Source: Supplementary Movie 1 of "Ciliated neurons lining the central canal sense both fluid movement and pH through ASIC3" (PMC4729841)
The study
The authors make patch-clamp recordings from CSF-c neurons beside the central canal in isolated spinal cord of adult river lamprey (Lampetra fluviatilis), and test whether these cells respond to jets of fluid and to changes in extracellular pH. The neurons have bulb-like protrusions into the canal, with cilia.

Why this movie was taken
It is part of the basic description of the living preparation. Tissue above the canal was sliced away to expose the lumen. Imaging is transmitted light (DIC/infrared), with no fluorescent marker, in a single panel. The lower electrode, entering from the right, is the patch electrode on one CSF-c neuron; the upper pipette, from the left, is the pressure pipette for fluid pulses. No pulse is given during this sequence. Red lines, not present in the first and last frames, indicate two locations of interest. Playback is at normal frame rate; the cooled chamber was at 4–8 °C. No clock or scale bar is seen in those frames.

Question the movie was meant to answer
Without a fluid pulse, is there any motion at the cilia of CSF-c neurons in the exposed canal, and if so, where and of what kind?

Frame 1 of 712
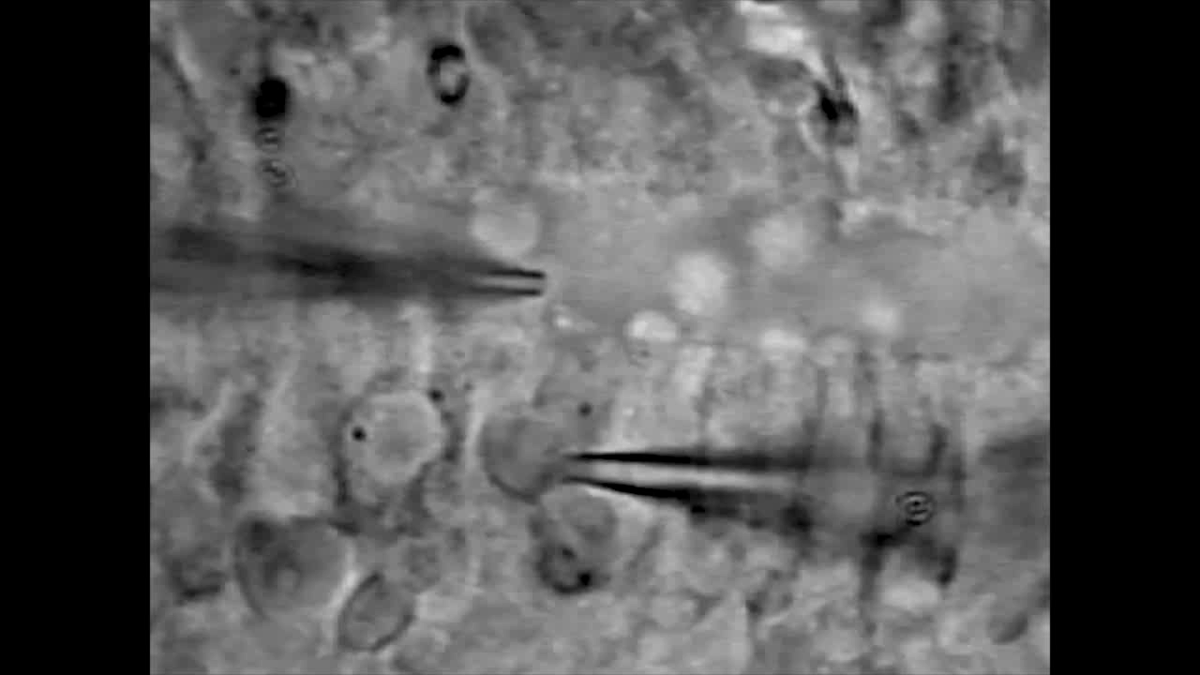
The spinal cord's central canal is exposed here. It runs across the field as a smooth, fluid-filled channel between two cellular walls, with ependymal cells lining it and CSF-contacting neurons set among or just beneath them. Each such neuron keeps its soma in the wall and sends a short process to the lumen, ending in a ciliated bulb bathed in cerebrospinal fluid. The pale rounded bodies along the canal's edge are probably these bulbs; others appear to lie within the lumen, at other depths or overhanging it. The patch electrode meets a rounded soma set back from the canal, while the pressure pipette opens into the lumen nearby.

In zebrafish and mice, related neurons carry the channel PKD2L1 and sense canal fluid or spinal bending; many use GABA. A bulb and cilium in the fluid could transmit flow or chemical changes to the soma. Motile cilia would also stir that fluid themselves, so their activity must be known before responses to jets can be interpreted.

The preparation appears intact and unstimulated, with smooth-outlined somata and a clear lumen. Individual cilia cannot be identified with confidence, and a single frame cannot show beating. Later frames must reveal whether any movement is localized and rhythmic, or merely drift.

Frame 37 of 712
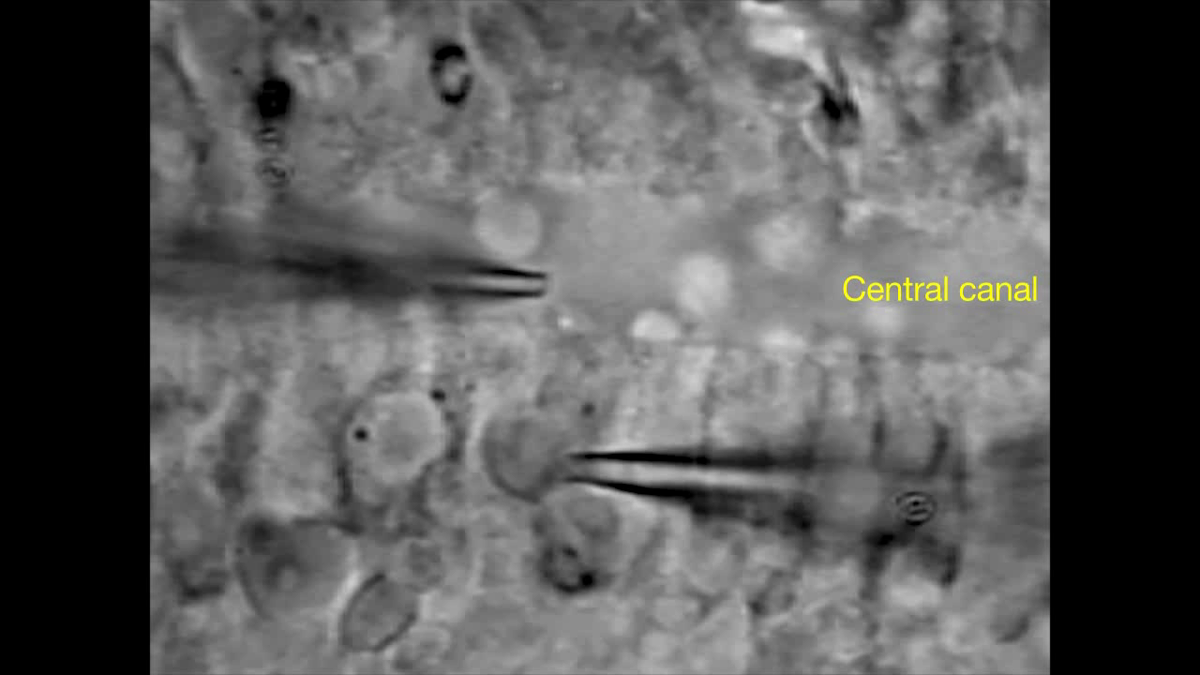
The canal wall and its neurons keep their shape over this short stretch, but the fluid at the wall is not still. Beside a pale dome on the wall, next to the patch electrode's shaft, a small dark fleck appears, shifts and fades several times. The fluid around it, and around a clearer dome nearer the pressure pipette, changes more from frame to frame than the wall tissue does. A thin cilium swinging through focus would look like this, although no whole shaft can be traced.

The patched soma keeps its rounded outline, and the pale bodies along the canal hold their places, as bulbs anchored to the wall would. On-screen lettering confirms that the clear channel is the central canal.

The whole preparation also rocks back and forth along the canal by about 3% of a soma's width, and the pressure pipette rocks with it. Such shared motion is a vibration of tissue or view, and it does not explain a fleck confined to one spot.

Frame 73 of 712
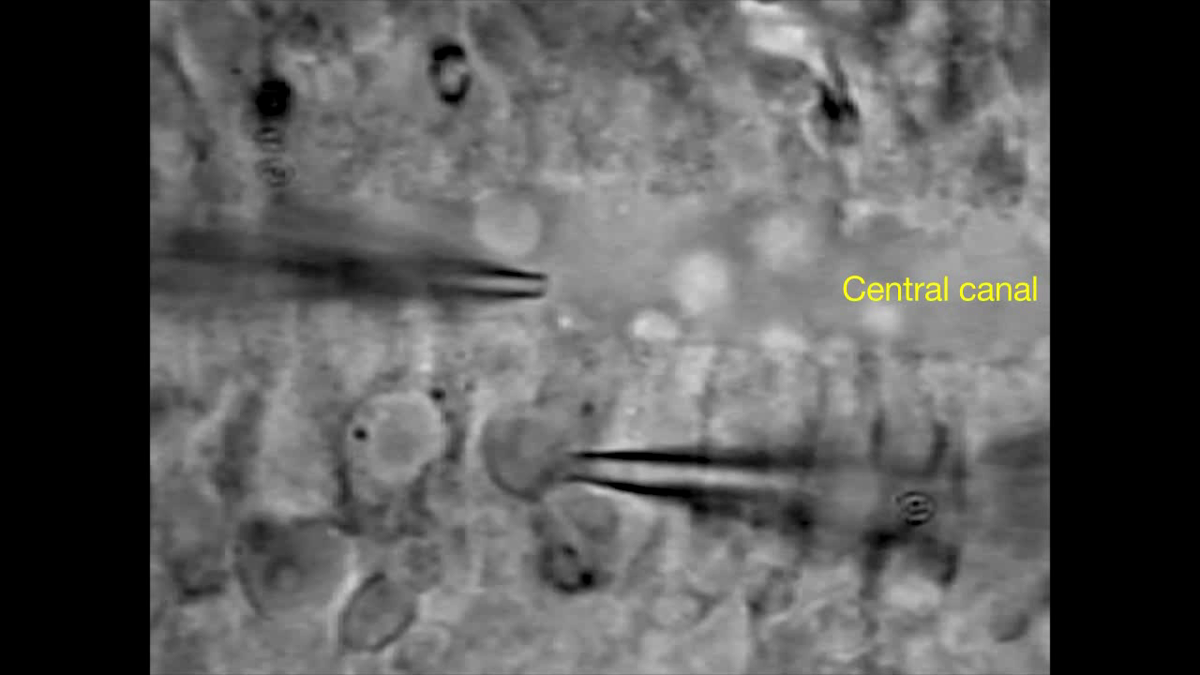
The somata and bulbs stay at rest while small structures in the fluid beside them keep moving. At the dome next to the patch electrode's shaft, a dark fleck passes over the bulb's outer edge and travels away from the pressure pipette, and another is present there late in the stretch. The lumen beside the clearer dome and just beyond the pressure pipette's mouth also changes more than any nearby tissue. Motion confined to these spots, with fixed bulbs, fits cilia beating on or near the endings; the cell that owns each one cannot be told.

The small rounded body on the wall below the pressure pipette's mouth neither bends nor shifts, and the larger pale bodies stay in place. The idle pipette is therefore not sending out a strong jet, although a weak leak could still stir fluid. The patched soma keeps its outline, so recording contact is not visibly distorting it. In other animals, cooling slows the ciliary beat without necessarily stopping it.

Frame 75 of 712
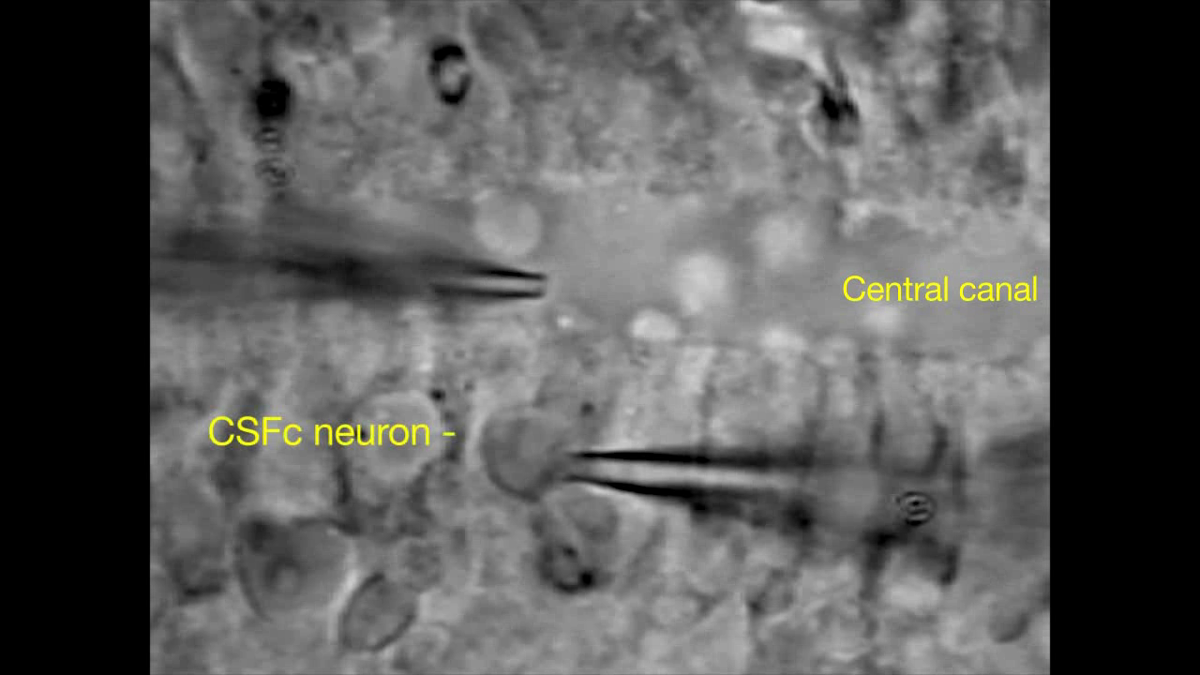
The patched cell is now identified by the authors' label as a CSF-contacting neuron, and neither it nor its neighbours visibly change over these two frames. Its rounded soma lies in the wall, a little more than one soma width from the lumen, so it must reach the fluid through a process. That process is not resolved here. One of the small pale bodies on the nearby canal edge may be its bulb, but no visible connection shows which.

This layout matters for the recordings. If the bulb and cilium are the sensory site, as work on related neurons suggests, a signal starting there would have to spread along the process to reach the electrode at the soma. Movement of the soma itself is therefore not needed, and its stillness says little about the cilium. Two frames are too few to judge a slow beat in the cold.

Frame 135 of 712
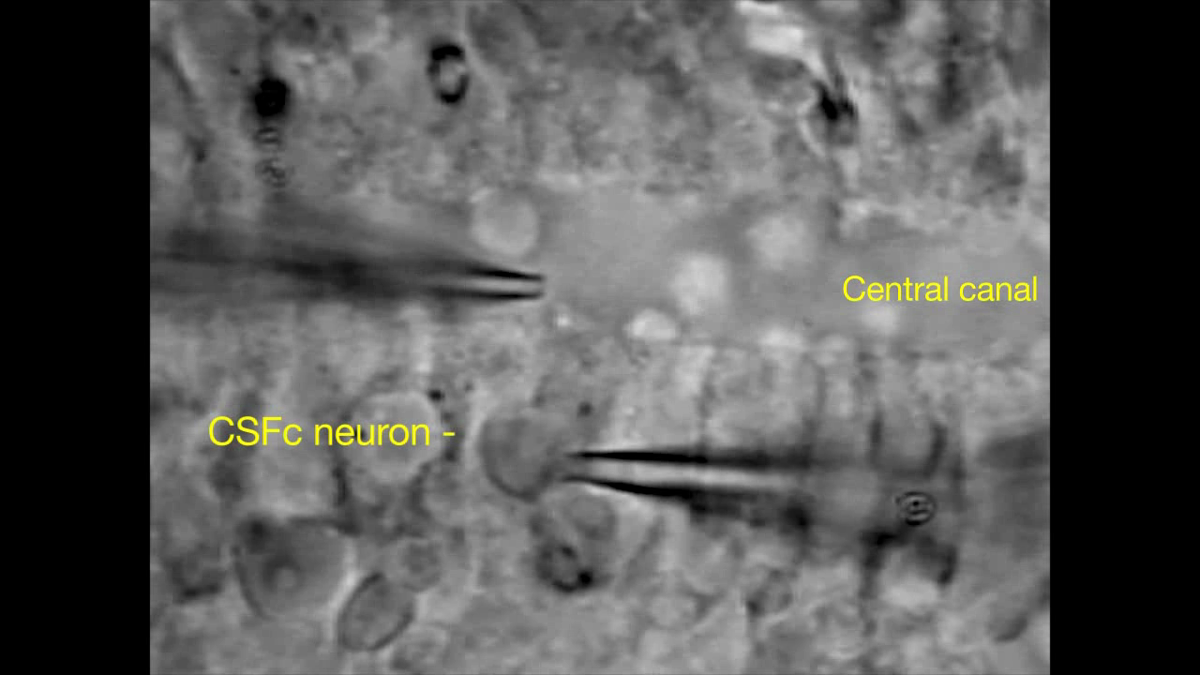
A cilium-like structure beats repeatedly beside a CSF-contacting ending in this longer stretch. At the dome next to the patch electrode's shaft, a small dark fleck sweeps over the bulb and out toward the wall, fades, and starts again. Three sweeps are clear, each crossing about a quarter of a soma's width in six to eight frames. The outward direction repeats and the return is not seen, as when a bent shaft leaves focus on its way back. Random jitter would not favour one direction.

The gap beside the clearer dome and the fluid below the pressure pipette's mouth also flicker more than any tissue nearby. So does a patch of wall beneath the pipette's shaft, perhaps another ciliated ending.

The patched soma, its neighbours and the bulbs keep their shapes and spacing; the slow sideways shift is shared and is drift. A pale speck in the fluid beyond the pipette hovers for about forty frames, so no strong current runs along the canal and any stirring is local.

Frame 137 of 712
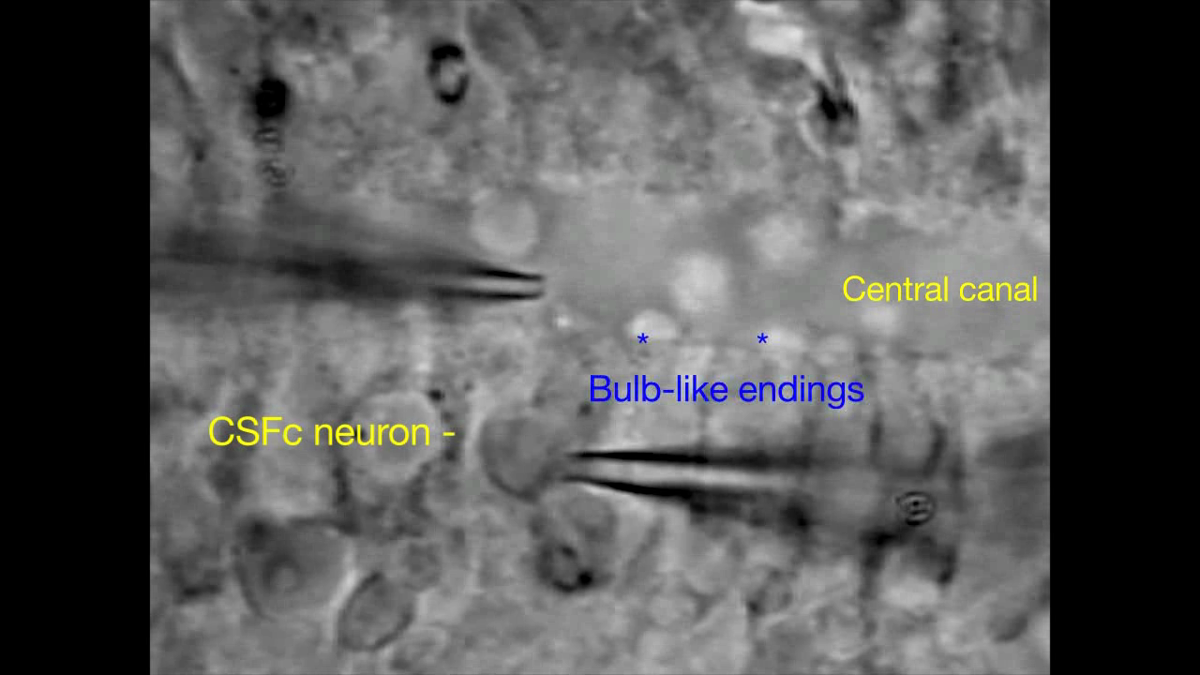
The authors now mark two pale domes on the canal wall beside the patched cell as bulb-like endings, which supports the earlier reading of the rounded bodies along this edge as the neurons' sensory-type terminals. The clearer dome has a flattened base against the wall and a rounded face in the lumen, as expected if a process passes between ependymal cells and swells where it reaches the fluid.

Such an ending exposes membrane and cilium directly to cerebrospinal fluid while the soma stays sheltered in the wall. In related neurons of other vertebrates, junctions with neighbouring cells hold the ending in place, which could explain why these bulbs stay put.

The dome where the fleck has been sweeping is the second of the two marked endings. Over these two frames the fleck moves slightly farther from the bulb and closer to the wall, finishing its latest sweep, while the bulb stays fixed. This ties the motion to a labelled ending, but the cilium could still belong to a neighbouring cell. Neither bulb can be traced to the patched soma.

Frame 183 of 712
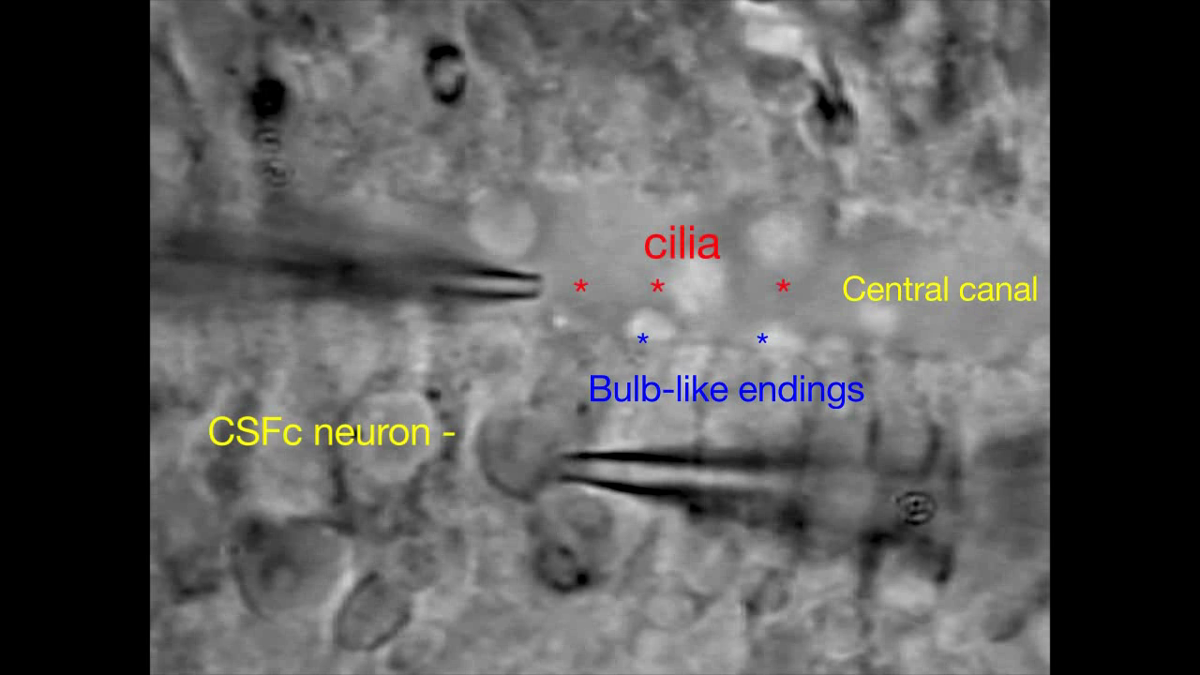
The authors now mark cilia at three positions in the canal, and a moving patch lies just wallward of each: below the pressure pipette's mouth, beside the clearer bulb and beside the second marked bulb. At the second bulb the dark fleck passes outward again at least twice. At the clearer bulb, the dark gap on the side facing away from the pipette waxes and wanes. The bulbs themselves stay put, so thin shafts probably move on anchored bases.

Ownership remains uncertain, because ependymal cells also bear motile cilia and no shaft can be traced to a bulb. In lamprey, dopamine-containing CSF-contacting neurons, which lie ventrally, have motile-type 9+2 cilia, whereas most cilia of the lateral, somatostatin-containing ones are of the sensory 9+0 type [PMC8809891]. The moving cilia could therefore belong to the first kind, to the minority of somatostatin cells with 9+2 cilia, or to ependyma. A shaft with no motor of its own, pushed by a neighbour's stirring, is also possible.

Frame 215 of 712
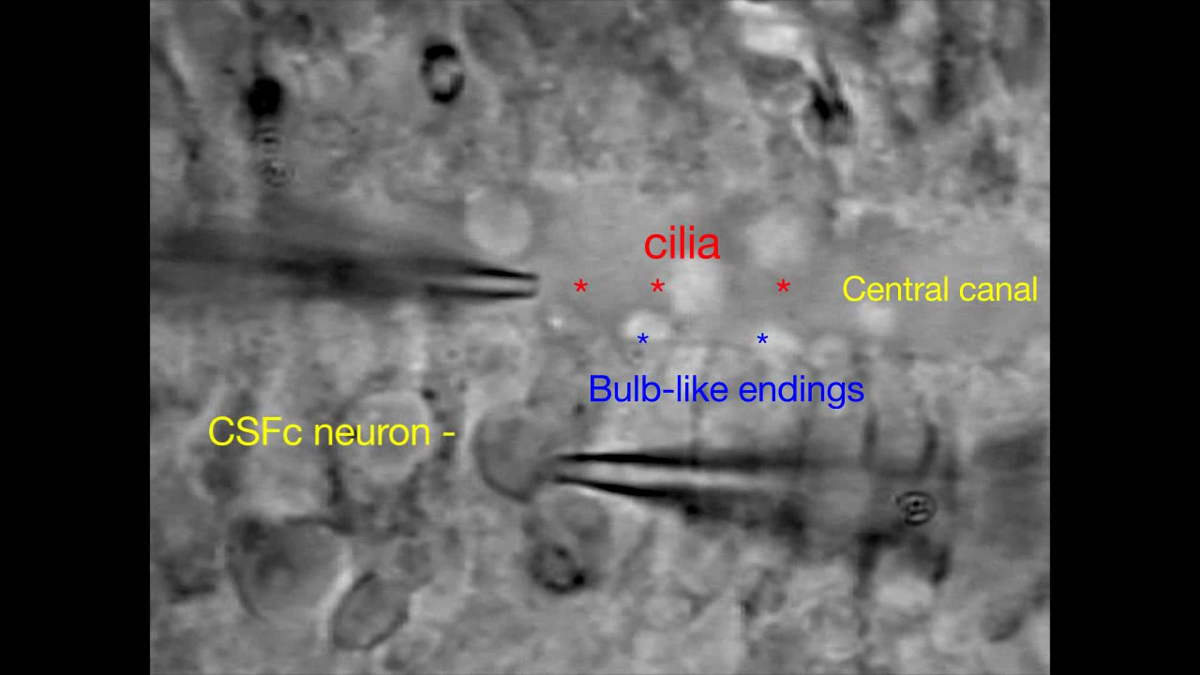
The cilia-like motion continues beside all three marked positions while the bulbs stay fixed. At the second marked bulb the dark fleck comes and goes at its outer edge, and the fluid beside the clearer bulb and the pressure pipette's mouth changes more than any tissue nearby. Motile cilia bend when dynein motors slide their microtubules against one another; here that bending moves the thin shaft without visibly rocking the much larger bulb.

Bulbs, wall, patched soma and both pipettes shift together along the canal by about 4% of a soma's width, so the preparation or view is drifting. The fleck moves within that shared frame, so drift is not its cause. Across the canal, the patch electrode moves slightly more than the soma, by about 1–2% of a soma's width, but the soma's outline does not change. That matters little for the beat, yet it is worth knowing in a neuron being tested for mechanical sensitivity. No sustained push bends the endings.

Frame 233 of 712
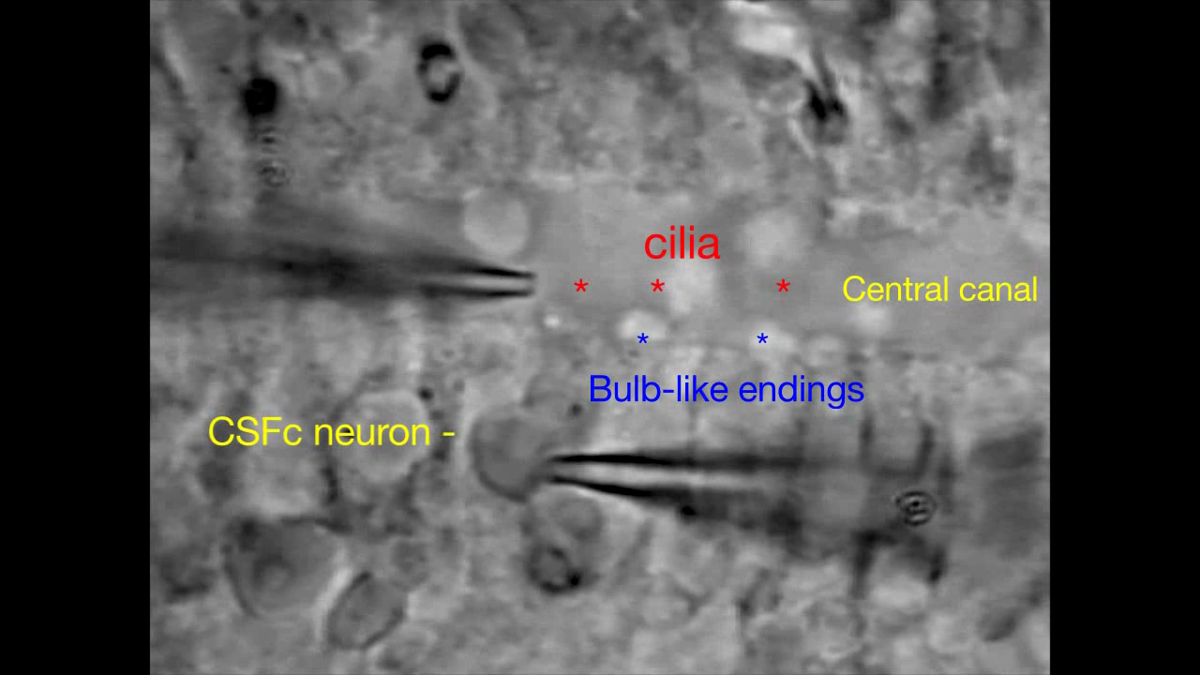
The fluid beside the marked bulbs keeps moving locally while the CSF-contacting neurons and canal wall stay mechanically quiet. A dark fleck shows again at the outer edge of the second marked bulb, and the patch beside the clearer bulb still changes more than the wall. The patched soma, the endings and both pipettes make the same sideways shift of about 4% of a soma's width, so this is drift and not a response to fluid. The endings keep their rounded faces and their spacing from the wall, which fits firm anchorage.

A smooth grey strip runs from the canal-facing side of the patched soma toward the wall, near the small bright body below the pressure pipette's mouth. It may be the neuron's process, which would make that small body a candidate for its ending and the moving patch beside it a candidate for its cilium. The strip fades before the lumen, however, and could be a neighbouring ependymal cell. If it is the process, the pressure pipette sits well placed to stimulate this cell's own ending.

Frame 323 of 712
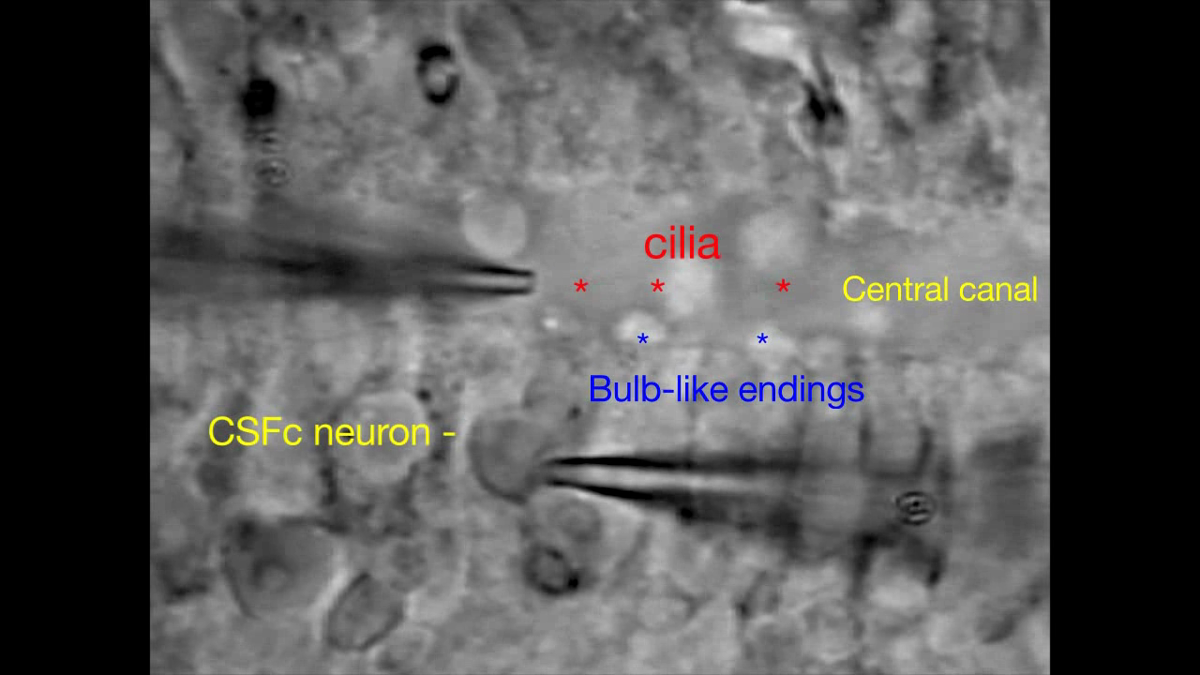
The cilia-like structures keep beating on fixed bulbs through this long stretch. At the second marked bulb the dark fleck returns at least six times, with sweeps directed away from the pressure pipette. Spacing is uneven, so this is a recurring stroke and not a strict clock. The gap beside the clearer bulb waxes and wanes faster. Both patches change far more than wall or soma, which argues against general flicker.

The bulbs' stillness fits this. In other systems a single cilium generates only piconewton-scale forces, probably too little to rock an anchored bulb visibly. At this scale viscosity dominates, so fluid stops almost as soon as the stroke does and hardly moves at a distance.

A dark particle that comes into view beyond the pressure pipette late in the stretch drifts by only a fraction of a soma's width. The fluid there can move, but no strong current runs along the canal. A brief shared rocking early on resembles the first one and is again the preparation or view.

